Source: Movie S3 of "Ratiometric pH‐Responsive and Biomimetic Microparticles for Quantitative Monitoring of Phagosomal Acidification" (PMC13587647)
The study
The authors make oil-in-water droplets about 8 µm wide, coated with IgG (a ligand for Fcγ receptors) and a pH-sensitive far-red lipid probe, LipH, which is brighter at acidic pH. They present them to RAW 264.7 mouse macrophages and use them to measure pH during phagocytosis.

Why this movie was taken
It is the inhibitor control. Cells were pretreated for 4 h with 200 nM bafilomycin A1 (BafA1), which blocks the proton pump V-ATPase, and imaged live at 37°C with BafA1 still present. A companion movie shows cells without BafA1. LysoTracker green (100 nM) was added to label acidic compartments such as lysosomes. Three panels show the same field: left, transmitted light with LysoTracker (green); middle, transmitted light with LipH (red); right, LipH alone. Round, dark-rimmed objects are droplets. The printed clock runs from 00:00 to 10:00, probably min:s. The scale bar has no printed length; it is 15 µm in the related figure.

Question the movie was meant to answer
When V-ATPase is inhibited, does the LipH signal of droplets change as they interact with macrophages, and what does the LysoTracker signal look like?

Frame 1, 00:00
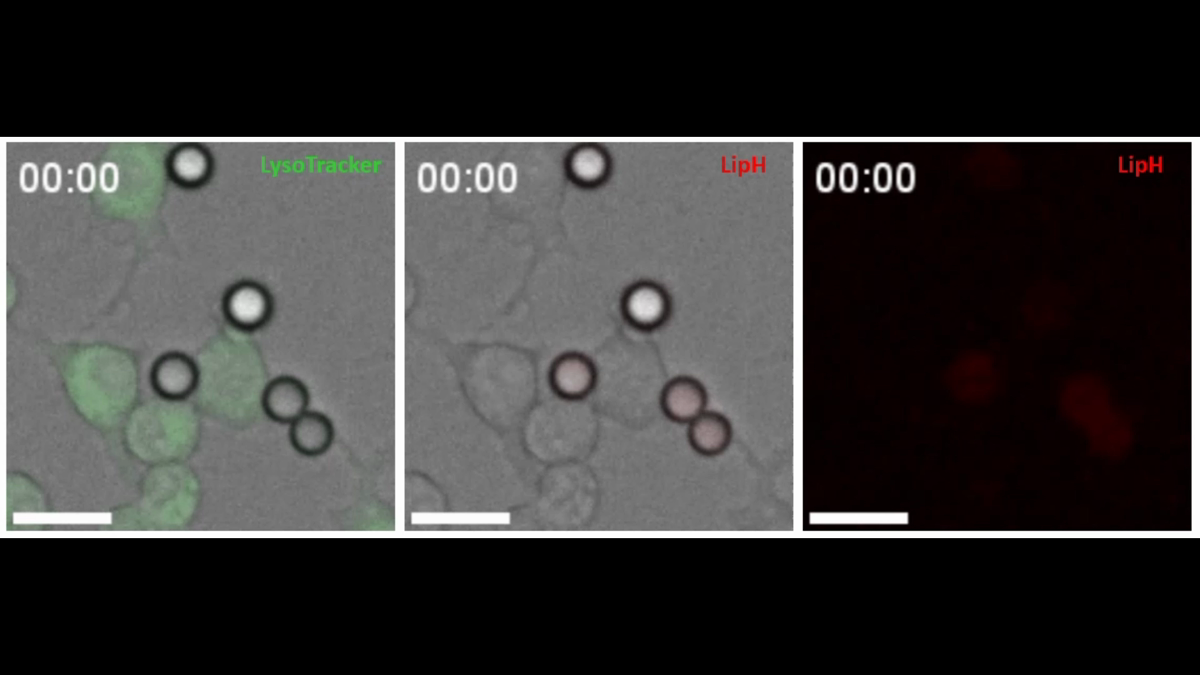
These RAW 264.7 macrophages meet droplets whose IgG coat can engage their Fcγ receptors. In untreated macrophages, clustered receptors signal through Syk to actin, which pushes a membrane cup around the target and seals it into a phagosome. Fusion with endosomes and lysosomes, together with proton pumping by V-ATPase, then acidifies the lumen, which should brighten LipH on the droplet surface. BafA1 blocks the pump, so the experiment asks whether LipH still changes when cells handle droplets without this proton source.

At the start, the cells are at the contact stage. One droplet sits among the clustered macrophages, another rests on a small protrusion from the cell beside it, and a touching pair lies against that same cell's other flank. None is clearly enclosed, although a single transmitted-light plane cannot exclude partial cups. LipH is dim on the central droplet and the pair, a baseline before any visible uptake; it is fainter still on the others, probably because they sit at a different focal height.

LysoTracker, a weak base normally trapped in acidic vesicles, is mostly a diffuse haze around paler, probably nuclear, regions, with few distinct puncta. That fits lysosomes that have lost their proton gradient during pretreatment, though this movie has no untreated cells for comparison.

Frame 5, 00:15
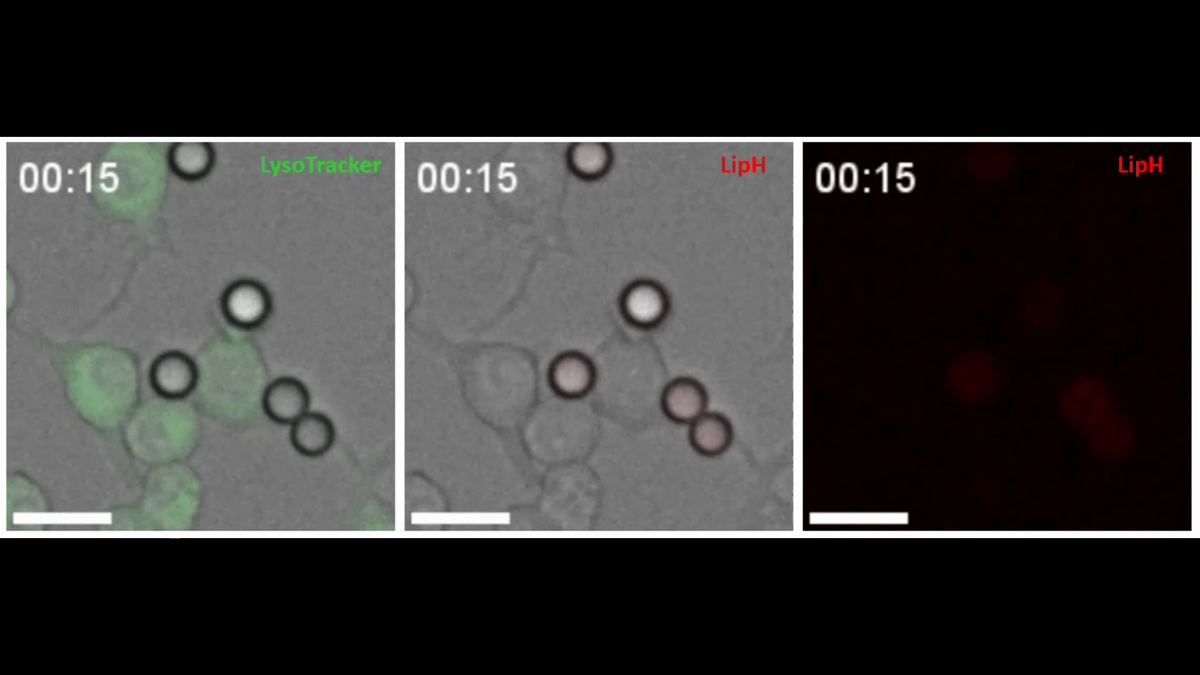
The macrophages keep remodelling their edges while droplet handling stays at the contact stage. The cell holding a droplet on its protrusion reshapes that contact: the rounded bump narrows into a tapered neck, still attached to the droplet. Actin rearranging under engaged Fcγ receptors could do this, but so could ordinary membrane ruffling or slight tugging by the droplet, and actin is not labelled here. Nearby, the long thin process of the uppermost cell bows into a smooth arc, so motility clearly persists with V-ATPase inhibited, as expected if BafA1 leaves the cytoskeleton working.

No droplet has visibly been engulfed. LipH remains near its starting level on the central droplet and the pair, and LysoTracker is still mostly diffuse. The steady LipH says little about the inhibitor yet: only 15 s have passed, whereas phagosomes in untreated macrophages typically acidify over minutes after sealing.

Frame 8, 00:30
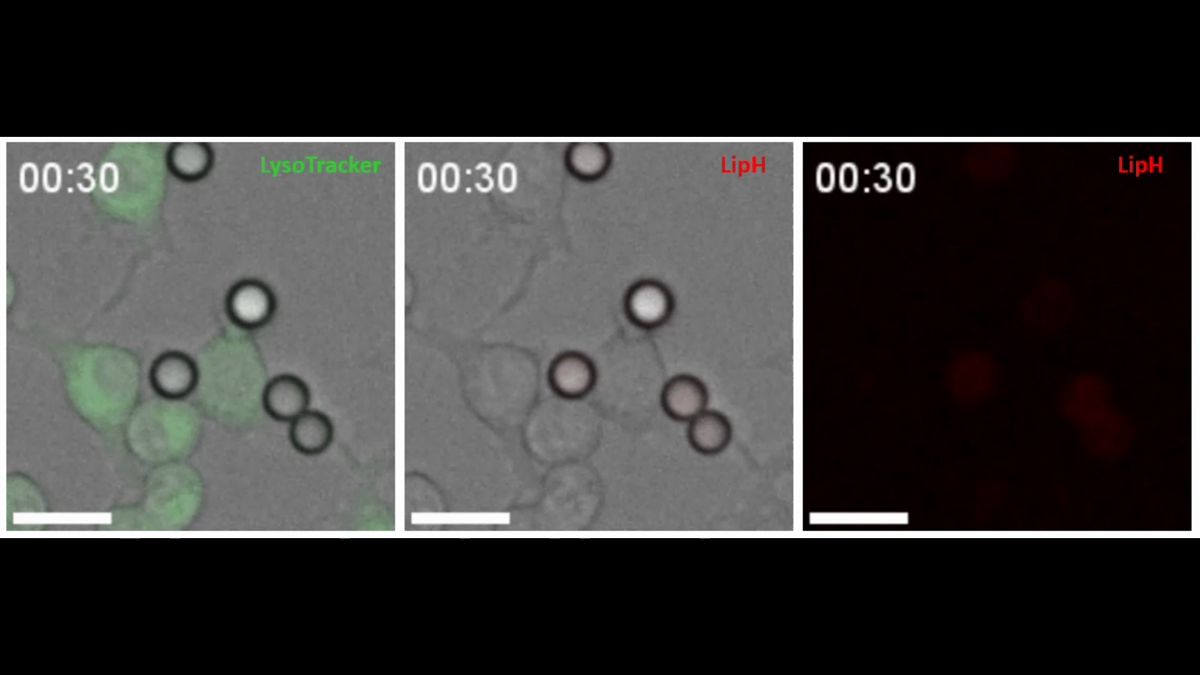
The macrophage with the droplet on its protrusion keeps its grip while the contact shifts. The droplet moves sideways by a little under 1 µm, and the neck now meets it off-centre, with a small membrane ledge on the side it moved away from. Contact that persists through this shift suggests adhesion, probably through IgG and Fcγ receptors, but the membrane has not advanced around the droplet as a closing cup would. Cell pulling and passive drift of a tethered droplet both remain possible.

The uppermost cell's process loses its smooth arc and becomes straighter, with a thicker, darker shaft. Its far end is harder to follow, through either partial retraction or a focus change. This exploratory remodelling away from any droplet shows that edge movement alone is not evidence of phagocytosis.

LipH stays at its starting level and LysoTracker remains diffuse. With no droplet visibly enclosed, this is still a pre-uptake baseline rather than a test of V-ATPase block.

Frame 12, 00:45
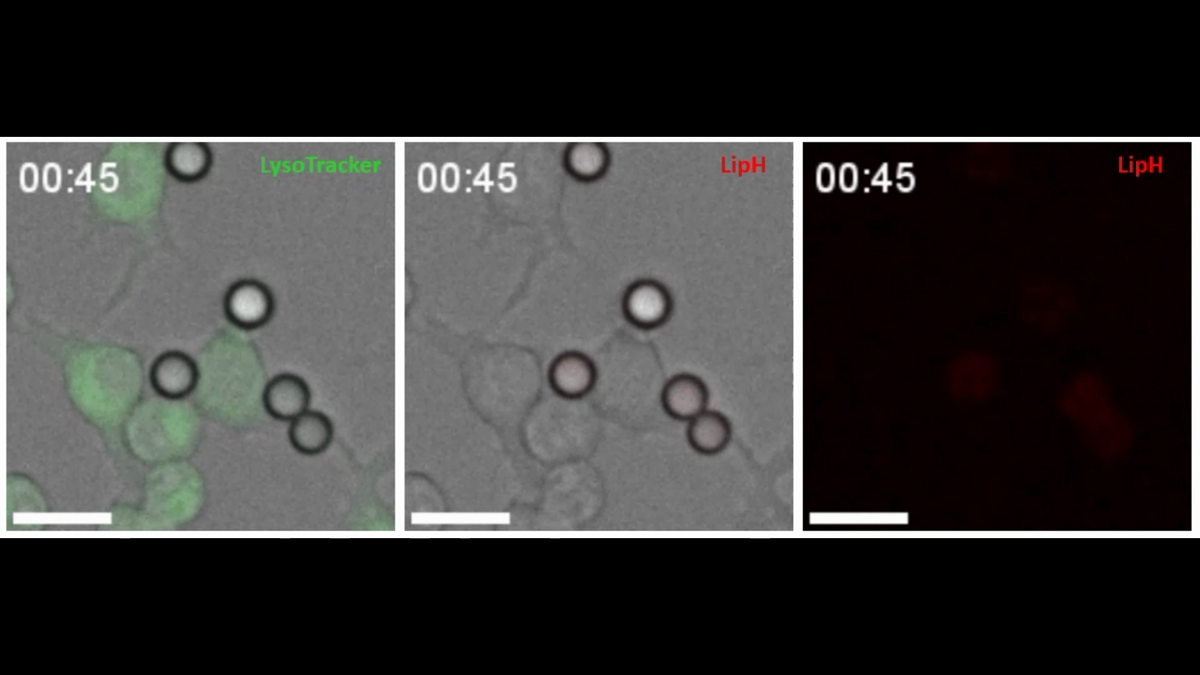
The macrophages are still holding droplets at their surfaces without visibly taking them in. The cell with the droplet on its protrusion keeps its narrow contact, and the droplet barely moves, so last interval's sideways shift has not continued into steady pulling or drift. No membrane arms advance around it. A stable tether fits IgG-Fcγ receptor adhesion, though nonspecific sticking could look the same. The central droplet and the touching pair also stay beside their neighbouring cells.

Edge remodelling continues only modestly: the uppermost cell's process remains extended, and its far end can still be traced, which weakens my earlier suggestion of partial retraction.

LipH shows no sustained brightening; slight changes in the faintest droplets are too close to background to read as pH. LysoTracker stays mostly diffuse, consistent with lysosomes still lacking a strong proton gradient. Without a visibly sealed phagosome, the steady LipH cannot yet be credited to V-ATPase inhibition.

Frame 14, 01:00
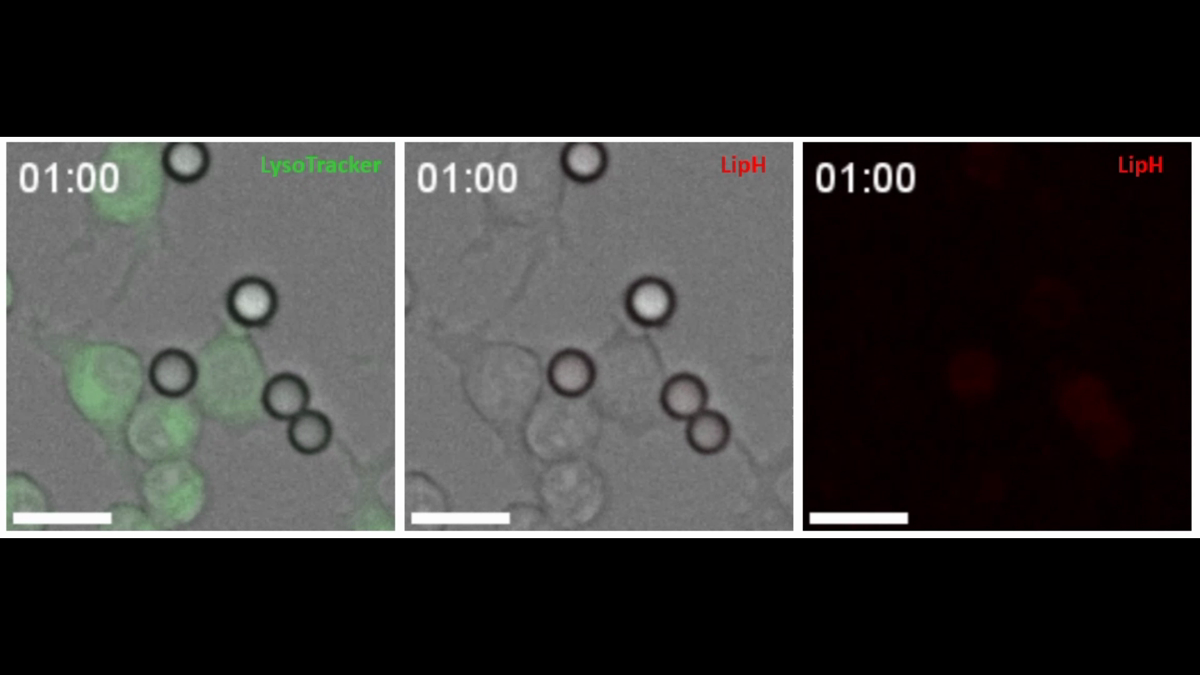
The macrophage with the droplet at its tip still holds it, but the droplet has moved again, by about 0.5 µm sideways. The other droplets do not follow this sideways shift, so it belongs to this contact. The droplet also moves about 0.3 µm outward, but the central droplet shifts by a similar amount in the same direction, so this part cannot be read as the cell letting go or pushing out. The earlier pause was therefore temporary, and the motion looks stepwise. The droplet now sits more off-centre on the tapered tip, as expected if it rocks or rolls on a small adhesive patch, probably IgG bound to Fcγ receptors. No membrane arms rise around it, so there is no sign of a cup closing here.

Elsewhere, the uppermost cell's process becomes thinner and fainter, while the leftmost clustered cell's process broadens and looks more frayed at its base. Both fit continuing actin-driven edge remodelling, although focus could contribute.

LipH does not brighten; its slight dimming on the pair is too small to interpret as pH. LysoTracker remains mostly diffuse.

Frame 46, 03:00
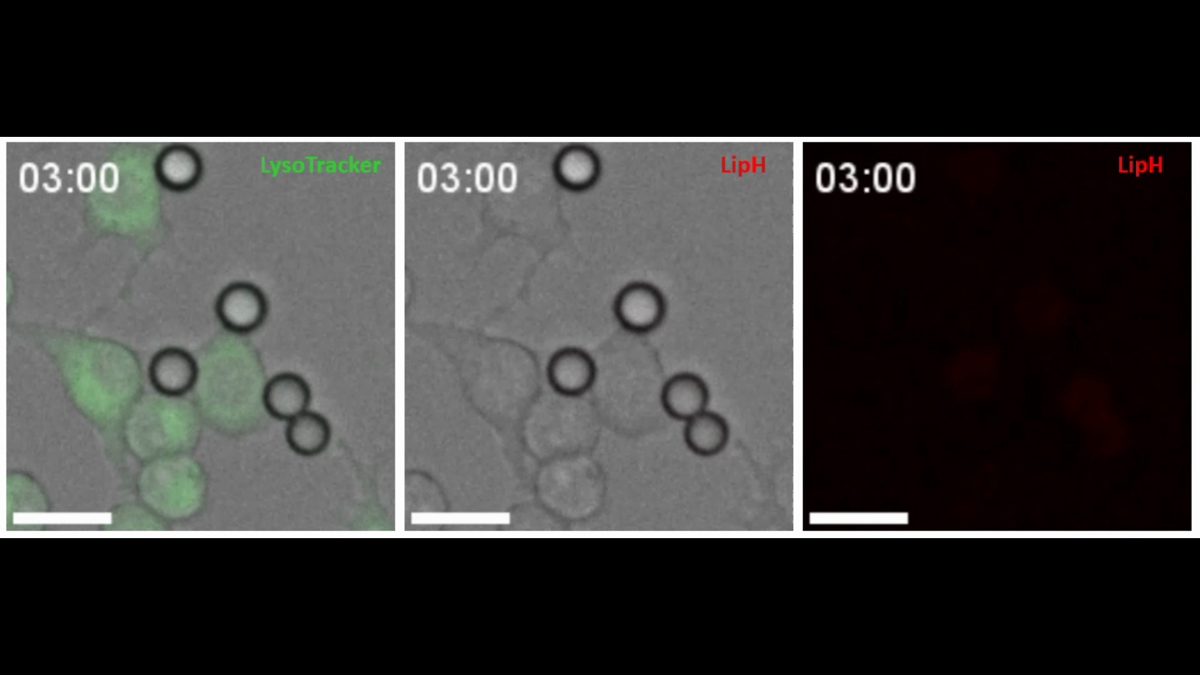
The macrophage with the droplet at its tip first lets it slump and spring back, then shortens its neck. At 01:15 the droplet drops about 1.4 µm toward the cell and 0.9 µm sideways, lying against the shoulder of the tip, and by 01:45 it has risen back out to the end of the neck. That recoil fits a flexible tether with one small adhesive patch, probably Fcγ receptor-bound, better than a cup advancing round the droplet. The droplet then rocks sideways in both directions while the neck shortens, and by 03:00 it sits on a broader apex. Compared with 01:00 it is only about 0.8 µm closer to the cell and 1.6 µm to the side, so net retraction is small beside the rocking. The central droplet and the pair barely move, which argues against stage drift. Actomyosin contraction would explain the shortening, but no membrane arms are visible and nothing is engulfed.

The leftmost cell stretches into a teardrop, and the uppermost cell redraws its thin processes, so motility persists with V-ATPase inhibited.

LipH roughly halves on the central droplet and the pair, opposite to acidification. The pair looks unchanged in transmitted light, so bleaching is likelier there than a focus change or a pH rise. LysoTracker remains mostly diffuse, with no clear return of bright puncta.

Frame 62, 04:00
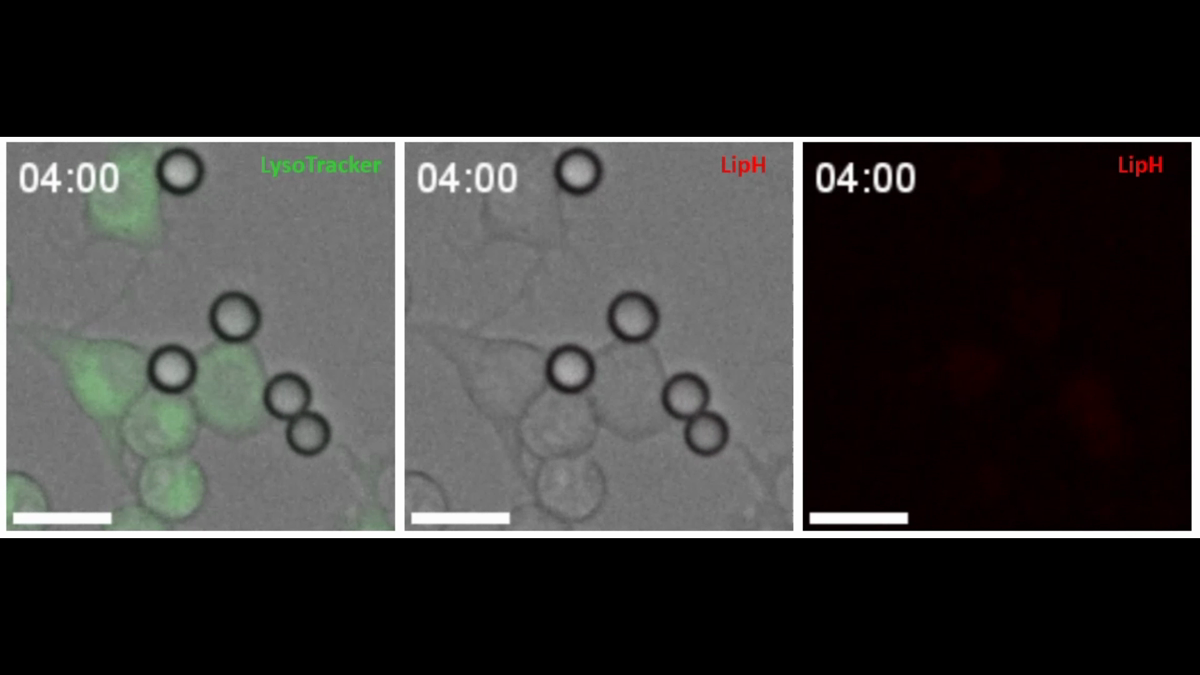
The macrophage with the droplet at its tip keeps drawing it in, by another 1.7 µm or so toward the cell body plus about 1 µm sideways. The motion is stepwise: a quick shift by about 03:15, slow creep, then a second inward step just before 04:00. The cell's apex flattens and broadens as the droplet settles against it, replacing the remnant of the tapered neck. The central droplet and the pair scarcely move, so the cell is probably reeling in its cargo through actomyosin contraction at an adhesive, perhaps Fcγ receptor-bound, contact. The droplet's outline stays largely outside the cell, so this is closer apposition, not demonstrated engulfment.

The uppermost cell's body becomes squarer while its thin processes continue to reshape, and the leftmost cell remains teardrop-shaped.

LipH stays low on every droplet, near or slightly below its 03:00 level, giving no sign of acidification while the cargo is still outside. LysoTracker keeps its broad patch beside the nucleus of the leftmost cell without strengthening, so lysosomes show no clear return of bright, strongly acidic puncta.

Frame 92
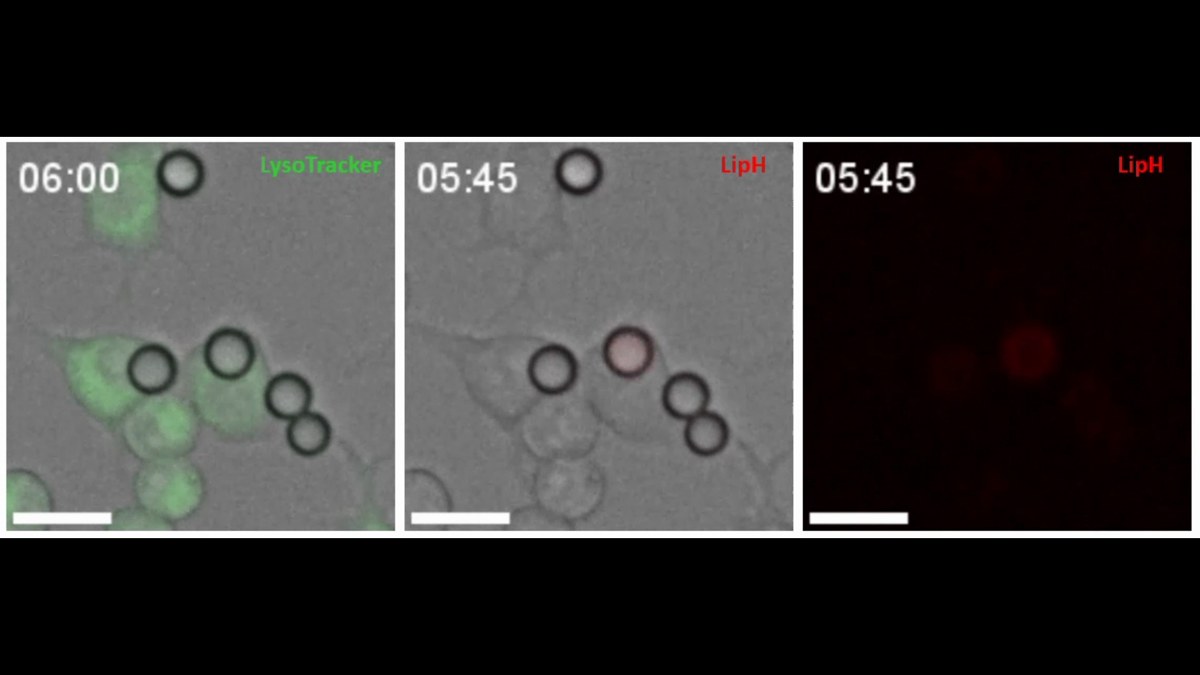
The macrophage that reeled in its droplet now appears to engulf it. The droplet sinks about 5.5 µm into the cell, with the fastest pull between 04:30 and 05:00, then slows as it settles. At about 05:00 a small bright ruffle appears on its outer side, and the cell's flank now rises beside it. This fits Fcγ receptor-driven actin wrapping followed by inward pull, with V-ATPase inhibited, although the plane cannot prove that the phagosome has sealed. The leftmost cell draws the central droplet about 3 µm over its own body, possibly a second uptake, while the pair stays put.

LipH on the first droplet jumps severalfold at 04:15, when the droplet has moved only about 0.3 µm and still sits largely outside the cell, and is brightest at 05:00. That start precedes the fast pull, so acidification of a sealed phagosome is a poor explanation. The signal then falls at 05:15, recovers by 05:45 and is low again in the 06:00 LipH image. Sustained acidification should not reverse so quickly. The droplet changing height relative to the optical section is likelier, though a transient or partial pH change cannot be excluded. The central droplet shows no comparable rise. LysoTracker stays diffuse and gathers no bright acidic puncta around either droplet, consistent with continued pump block.

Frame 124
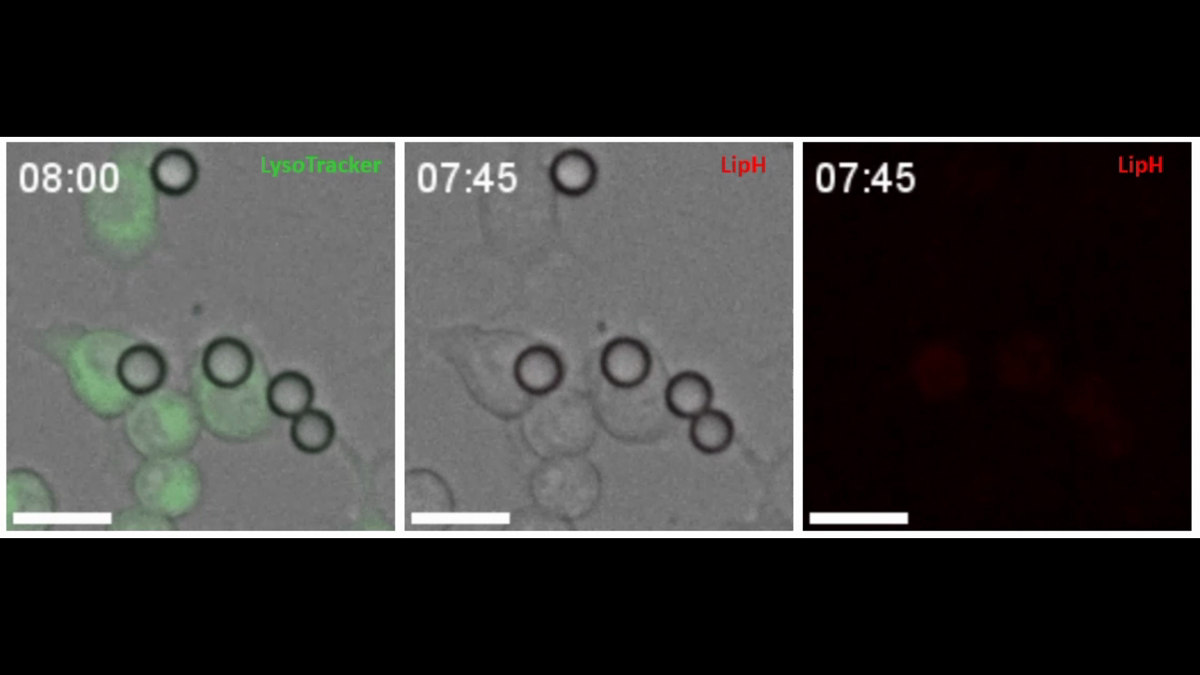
The macrophages continue taking droplets in with V-ATPase blocked. The cell that reeled in its droplet draws it about 1.3 µm deeper, mostly by 07:00, and its edges now flank both sides. The leftmost cell pulls the central droplet another 1.6 µm or so over its own body, while its trailing process shortens and the body rounds up. The pair barely moves. Continued inward transport fits actomyosin-driven uptake, which does not directly need the proton pump. In other macrophage-like cells, BafA1 likewise cut the late, acidified stage of bead phagocytosis and enlarged the early one (PMC6002608). Sealing is still unproven here.

LipH does not behave like a progressively acidifying phagosome. The reeled-in droplet fades almost to background at 06:15, brightens from 06:45 to 07:30, then drops fourfold at 07:45. The central droplet brightens with it at 06:45–07:00 but against it at 07:45, so the two share no steady rhythm. In the companion movie without BafA1, droplets inside cells stay bright with only small steps between images. Small height changes of the reeled-in droplet are the likeliest cause, and its transmitted brightness shifts faintly in parallel. The pair dims without recovering and without changing in transmitted light, as bleaching would predict. LysoTracker stays mostly diffuse, as expected if lysosomes remain poorly acidified.

